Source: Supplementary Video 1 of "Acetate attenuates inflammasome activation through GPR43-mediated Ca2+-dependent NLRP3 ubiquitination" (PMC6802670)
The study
The authors treat cultured mouse macrophages, primed with bacterial LPS, with the short-chain fatty acid acetate, and test whether and how it affects the NLRP3 inflammasome, including the part played by intracellular calcium.

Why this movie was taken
It is one of four videos of the cytosolic calcium assay. Macrophages (peritoneal macrophages according to the figure legend) were primed with LPS (100 ng/ml, 3 h), loaded with the calcium dye Fluo 4-AM (green, brighter when cytosolic calcium is higher), treated with or without acetate (20 mM, 30 min) and with 2-APB (50 µM, 15 min; used to inhibit the IP3 receptor) in some conditions, then stimulated with nigericin (20 µM), an inflammasome activator. Single panel, inverted widefield fluorescence microscope, excitation 485 nm, emission 520 nm. The caption and frames do not say which treatment this video shows, or when nigericin was added. No clock or scale bar is visible; frame interval and scale are not given.

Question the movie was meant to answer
Does the cytosolic calcium signal in these macrophages change during the recording, and if so when, how, and in which cells?

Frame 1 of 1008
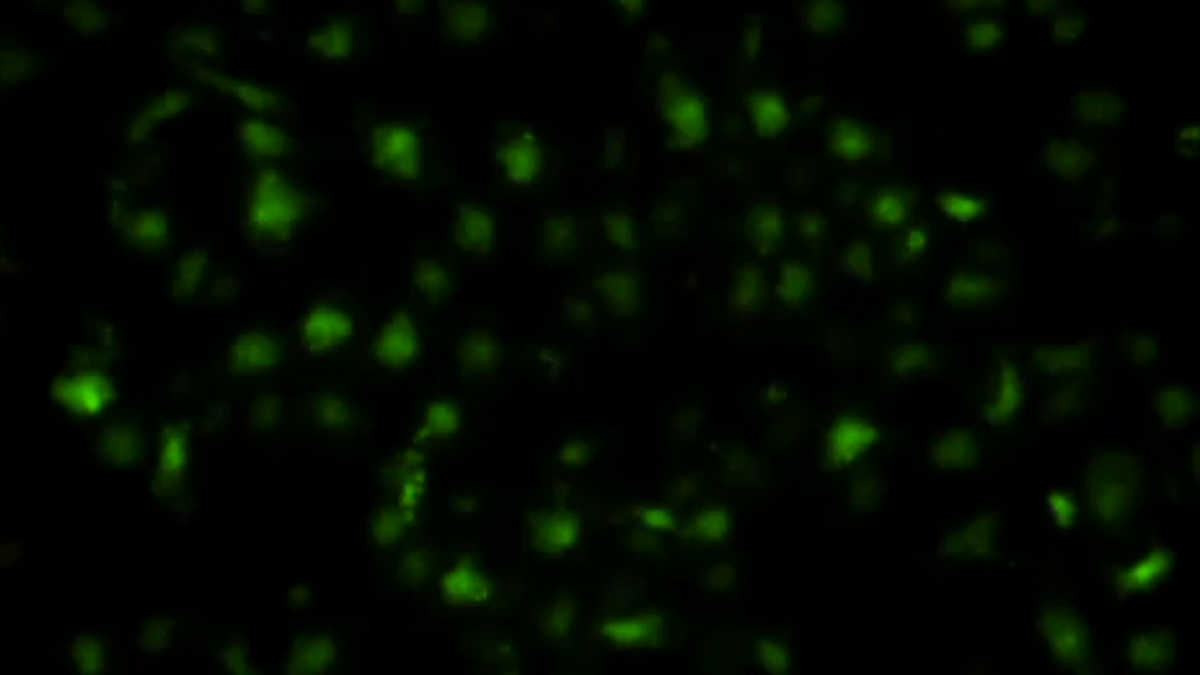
These LPS-primed macrophages should already have raised their NLRP3 and pro-IL-1β, a step known from other work that arms the inflammasome without assembling it. Nigericin supplies the second signal: it exchanges potassium for protons across membranes, and the resulting potassium loss triggers NLRP3 to assemble with ASC and caspase-1. Calcium may feed into this step, though how far it is required is debated. Macrophages normally keep cytosolic calcium near 100 nM by pumping it into the ER and out of the cell; IP3 receptors can release the ER store, and emptying it opens plasma-membrane calcium entry. The experiment asks whether acetate changes this calcium response, with 2-APB as a test of IP3 receptors, although 2-APB also affects store-operated entry.

At the start, the macrophages are scattered, mostly separate, and either rounded or spread and elongated. Nearly all visible cells hold some Fluo-4 signal, but a few are much brighter than their dim neighbours. Because Fluo-4 reports one intensity, that spread could reflect differences in calcium, dye loading, cell thickness or focus. One beaded, granular patch may be dye trapped in vesicles or a damaged cell. A single frame cannot show whether the cells are resting or already responding; it gives each cell's own starting level for comparison.

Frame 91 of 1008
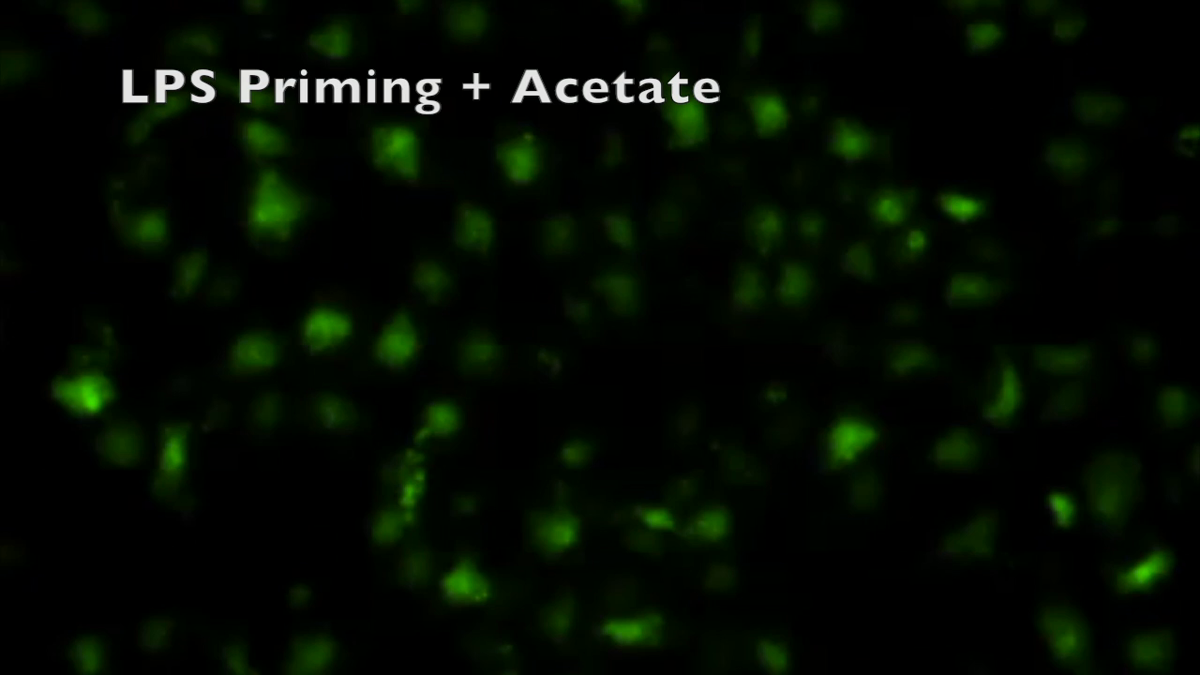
The macrophages hold steady calcium over this interval: bright cells stay bright, dim neighbours stay dim, and nine in ten keep their Fluo-4 level to within about 6%. No cell shows a flash, a sustained rise or a wave. The on-screen label now identifies the condition as LPS priming plus acetate, which the first note could not know; it names neither 2-APB nor nigericin. By the protocol, acetate was given before the stimulus, so these cells have probably already met it.

In other work, acetate activates GPR43, a receptor that can signal through Gq and phospholipase C to make IP3 and release ER calcium, or through Gi to lower cAMP. Any early release could have been cleared by pumps before recording, or could have settled at a raised plateau; without an untreated comparison, flat Fluo-4 cannot separate these. The picture keeps updating at a regular pace under the title, so this looks like a live baseline rather than one held image, although compression could hide changes of a few percent.

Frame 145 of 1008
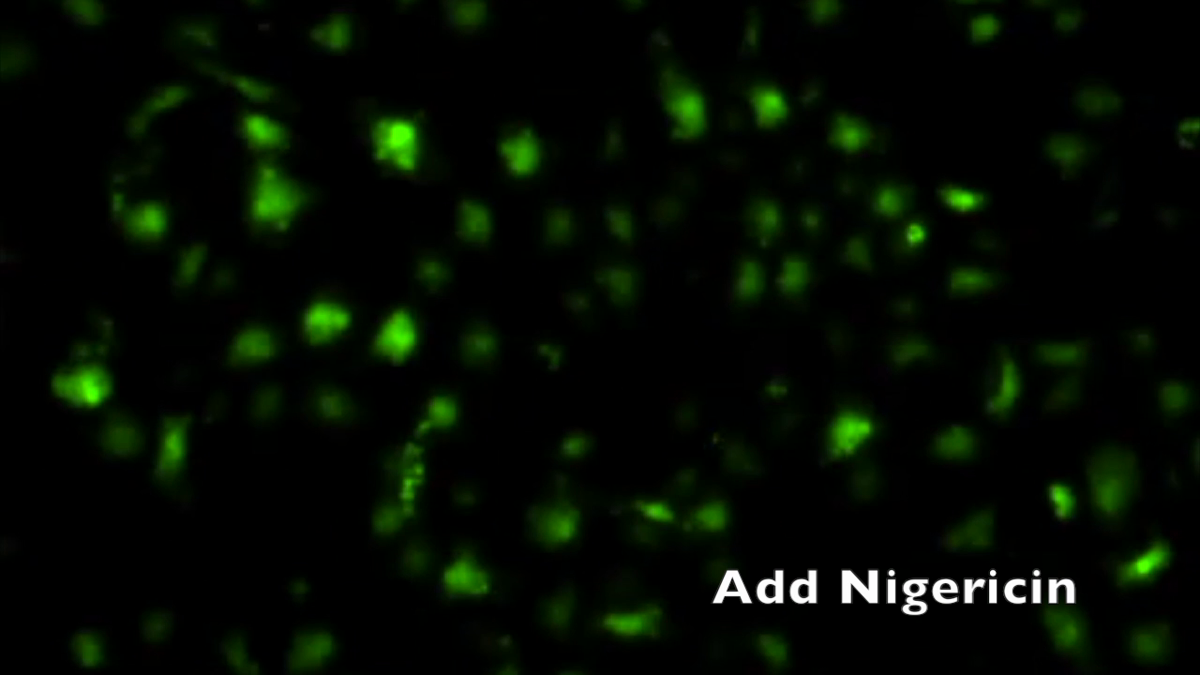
Nigericin is now being added according to the label, so the earlier frames were the pre-nigericin baseline. The field first jumps, slides and blurs as the dish is disturbed, and cells look dimmer while out of focus. When the image settles just before the end, the median macrophage is about 1.2 times its baseline, but the gain is very uneven: a few cells, including the lobed bright cell and the small cell beside the large cell near the arc of elongated cells, roughly double, while about one in five has barely changed.

Refocusing can sharpen everything together, but it does not easily double one cell and leave its neighbour flat. So some macrophages have probably begun a cytosolic calcium rise, each at its own time, and the rest have not. Nigericin itself carries potassium and protons rather than calcium, so the rise would be secondary, through ER release or plasma-membrane entry. The acidification it can cause would weaken calcium binding by Fluo-4 and could mask part of it. No wave passes between cells, and none loses its dye abruptly.

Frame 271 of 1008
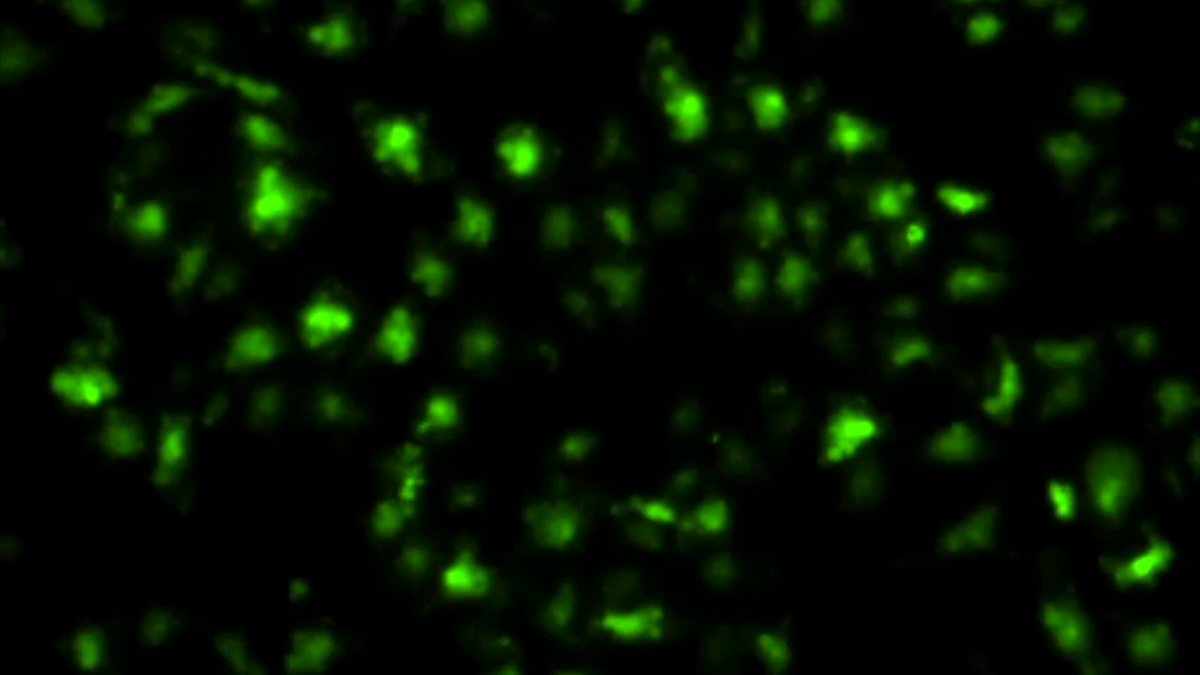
After nigericin, almost every macrophage raises its Fluo-4 signal, and the median cell reaches about 1.9 times its pre-nigericin level. This is the main cytosolic calcium response. It is slow and staggered: the early responders, such as the small cell beside the large one near the arc, peak and are already falling, while cells that had not moved at the last note now climb two-fold or more. No cell flashes, oscillates or passes a wave to a neighbour. Each cell probably reaches its own threshold for calcium entry or release, rather than all emptying their ER at once. In ATP-stimulated macrophages, potassium loss is needed for sustained calcium entry (PMC5399176); nigericin could act similarly, though that is a guess.

Focus is a poor explanation for most of it, because the field no longer shifts and the light summed over the whole field also rises about 60% in this interval.

Several cells develop rounded lobes and broader outlines, as in blebbing or swelling. A fine granular fragment fades and the beaded patch softens, so some focal drift may contribute to that look. No cell abruptly empties of dye.

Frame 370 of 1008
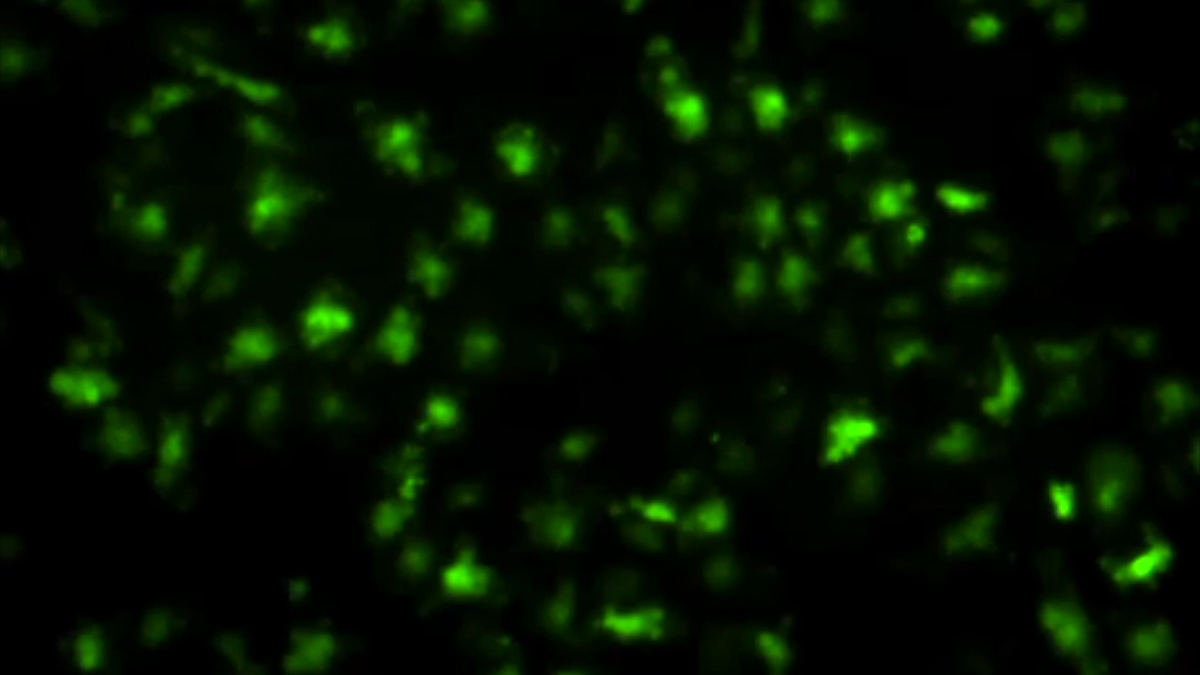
The macrophages reach their overall peak and then diverge. The median cell is still near 1.8 times its pre-nigericin level at the end, but about four in ten have lost more than a tenth of their signal. The large, bright macrophage near the arc of elongated cells falls by nearly half, as does the smaller cell beside it; the big rounded cell loses about a seventh, and several compact bright cells hold. A few late responders are still rising. This unevenness argues against lamp drift or uniform bleaching.

Falling cytosolic calcium is one explanation, with pumps returning it to the ER or out of the cell. The slow fade could equally be dye loss: macrophages are known to export such dyes through anion transporters, and gasdermin pores would also let Fluo-4 escape. A faint haze now begins to build between cells as the brightest ones dim. Out-of-focus light should weaken as its source cells fade, so dye reaching the medium is the more likely source; there, millimolar calcium would keep it bright. Acidification could also contribute to the fade.

No cell flashes or visibly bursts, and no wave spreads between neighbours.

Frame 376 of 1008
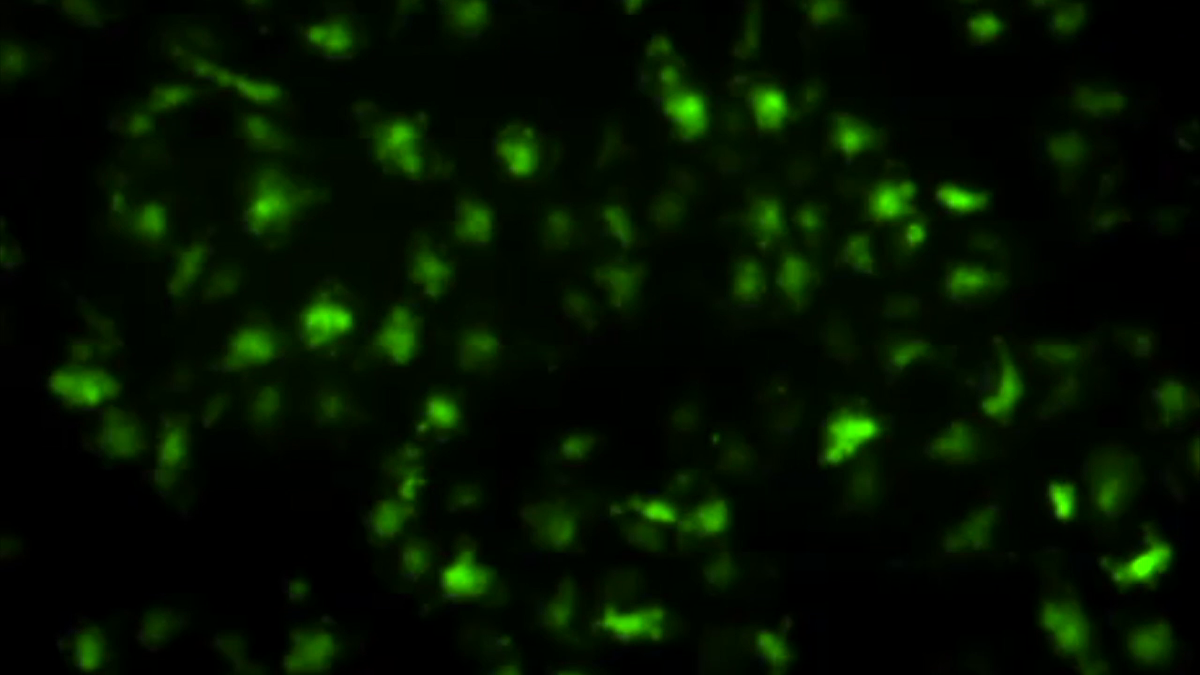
The macrophages lose a little more Fluo-4 signal, about 10% in the median cell, and the large fading cell near the arc of elongated cells and its smaller neighbour both weaken. The compact bright cells keep their level. The drop looks like one step only because the compressed movie fully redraws its image here, so a slow loss that had been partly held back in dim areas appears at once. It is therefore no sudden collapse or rupture, but it is no pause either.

The dim background between cells steps up in the same redraw. It lies broadly across the cell-rich part of the field rather than concentrating around one fading cell, which is what dye released by many macrophages and mixing in the medium would give. That strengthens the case for dye loss, although a shift in display level could add to a signal this faint. Loss confined to some cells while others hold still fits export or leakage from individual macrophages better than bleaching.

No cell spikes, and none abruptly empties.

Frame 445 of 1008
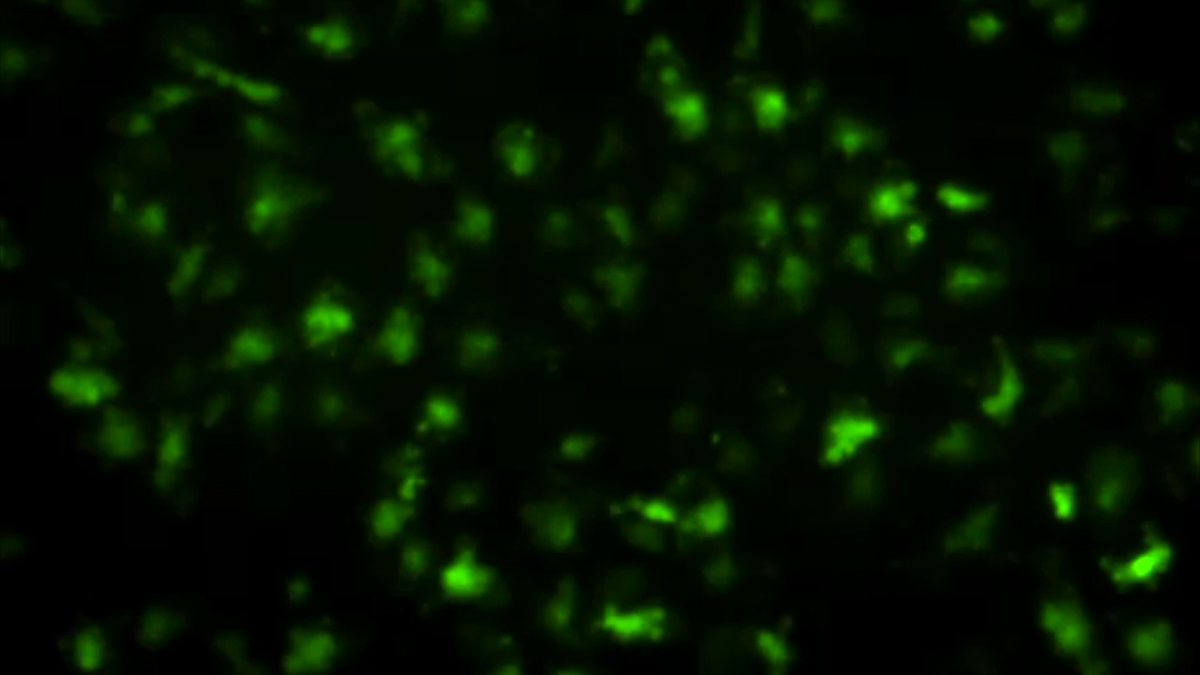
The macrophages continue their uneven loss of Fluo-4 signal. The large fading cell near the arc of elongated cells drops by about 30%, its small neighbour by about a quarter, and the rounded cell with a faint rim and a small bright spot by a third, mainly from its body. The compact bright cells, including elongated and angular ones farther across the field, mostly hold; the largest angular cell loses about an eighth.

The large fading cell is now clearly below its own level before nigericin. Pumps restoring calcium should stop near the resting level, so calcium clearance alone does not explain this; dye leaving the cell, or acidification weakening the dye, probably does. The haze between cells keeps growing, which favours dye leaving. Spot and rim persisting as the body dims could mean that some dye sits in vesicles or membrane compartments, where it would not follow cytosolic calcium; this is a guess.

No cell shows a wave, a late spike or abrupt dye loss, so nigericin has produced no visible rupture. Gradual leakage through small pores would not need one.

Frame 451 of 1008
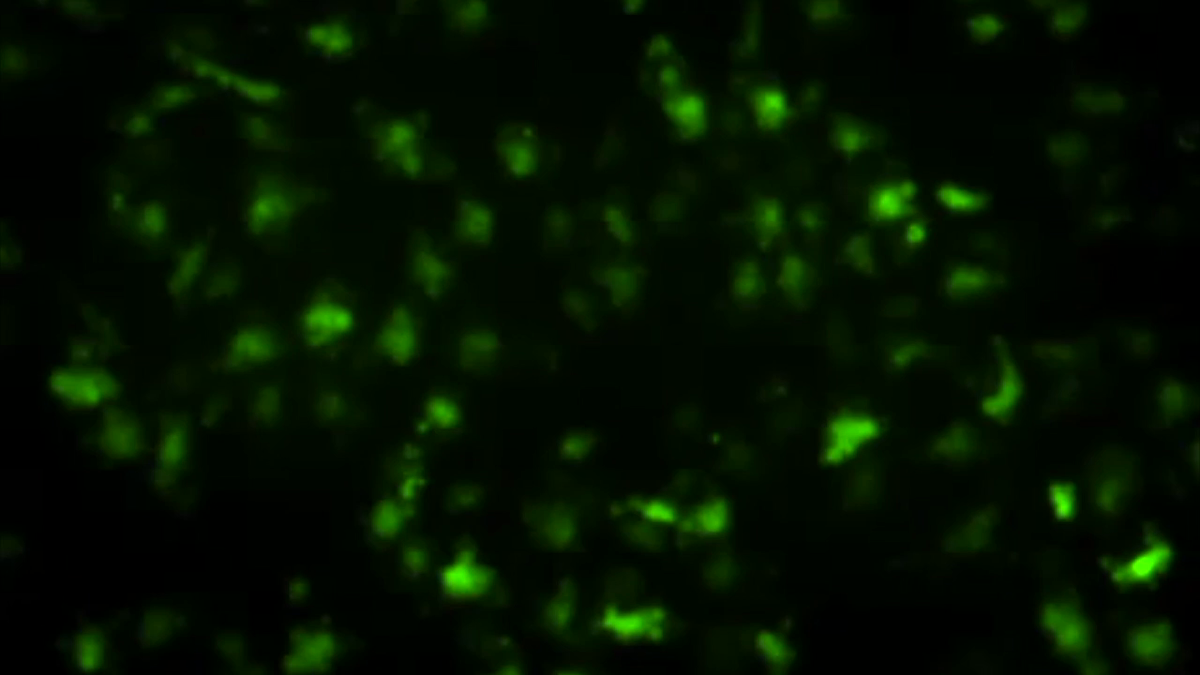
Most macrophages step down in Fluo-4 signal here, by about 12% in the median cell. The large fading cell near the arc of elongated cells, its small neighbour and the many dim and moderately bright cells all weaken, while the compact bright cells barely change. Fine texture softens at the same moment because the whole image is redrawn, so the step is the display catching up with a slow loss, not a sudden event. The loss itself is more than softening: it differs from cell to cell, and the haze between cells rises with it.

Fading cells and a brightening surround are what macrophages releasing Fluo-4 into calcium-rich medium would produce, by transporter export or through membrane pores; calcium clearance or acidification alone would not light the surround. Calcium may be falling as well, but this dye can no longer show how far.

With no cell spiking and no wave crossing between neighbours, there is no sign of a late, abrupt release from the ER. Cells also keep their outlines, so none has visibly burst.

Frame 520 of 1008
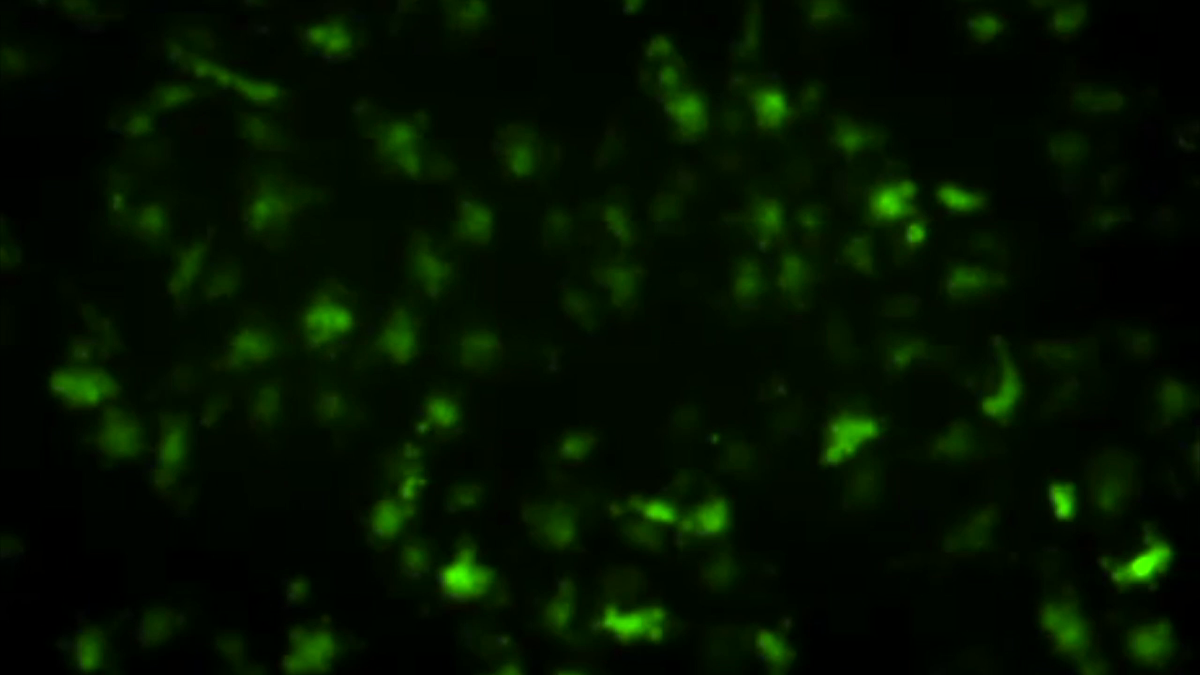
The macrophages keep losing Fluo-4 signal unevenly, with no new calcium spike. The large fading cell and the rounded cell with the faint rim each lose roughly 30%, and moderately bright cells in the central cluster lose about a tenth. The compact bright cells hold, and so does the beaded patch. About a third of the cells now sit clearly below their own pre-nigericin level, so for them calcium removal is no longer a sufficient explanation.

The small bright spot on the rounded cell fades from view as the cell body dims. If it held dye in a vesicle, that store is not permanent; a surface bleb losing dye with its cell would look the same.

The cells that keep their signal are the informative contrast. Under the same illumination they neither bleach nor leak noticeably, so the fading cells have probably changed their transport or their membranes, unless dye in the bright ones is bound or compartmented. Outlines stay fixed and no cell bursts. The size and timing of the response still need the recording without acetate before either can be credited to it.

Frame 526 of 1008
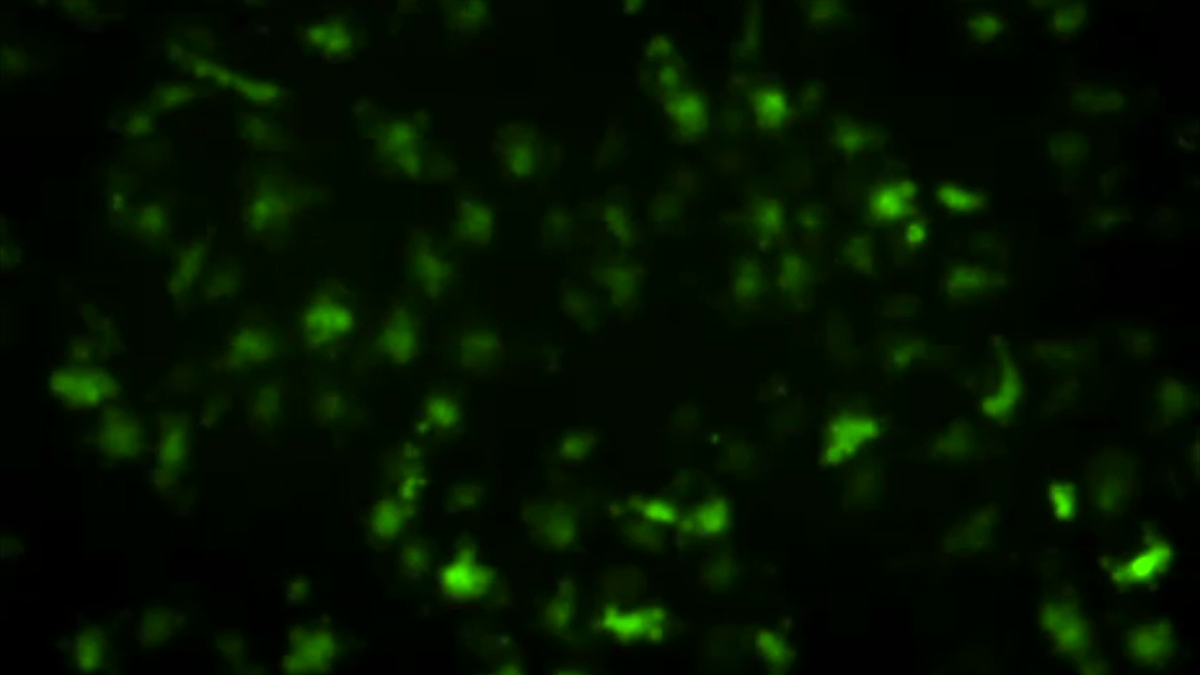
The macrophages show no calcium spike or wave in these six frames. The compact bright cells, the small round cell beside them and their dim neighbours hold until the image is redrawn at the very end of the interval, when most cells come out about 13% dimmer. The brightest compact cells and the small round cell barely move. Such a short stretch contains at most one or two new camera images, so quiet frames before a redraw say little about whether the cells are stable, and the step collects loss from a longer period.

The loss again spares some bright cells and falls on most others, and the haze between cells rises with it. That fits gradual escape of dye from many macrophages. It gives no support to a sudden event at this moment, such as synchronous ER release, which would brighten cells, or rupture, which would empty single cells completely. Cells that stay bright may still differ from dim ones in dye content or binding rather than calcium.

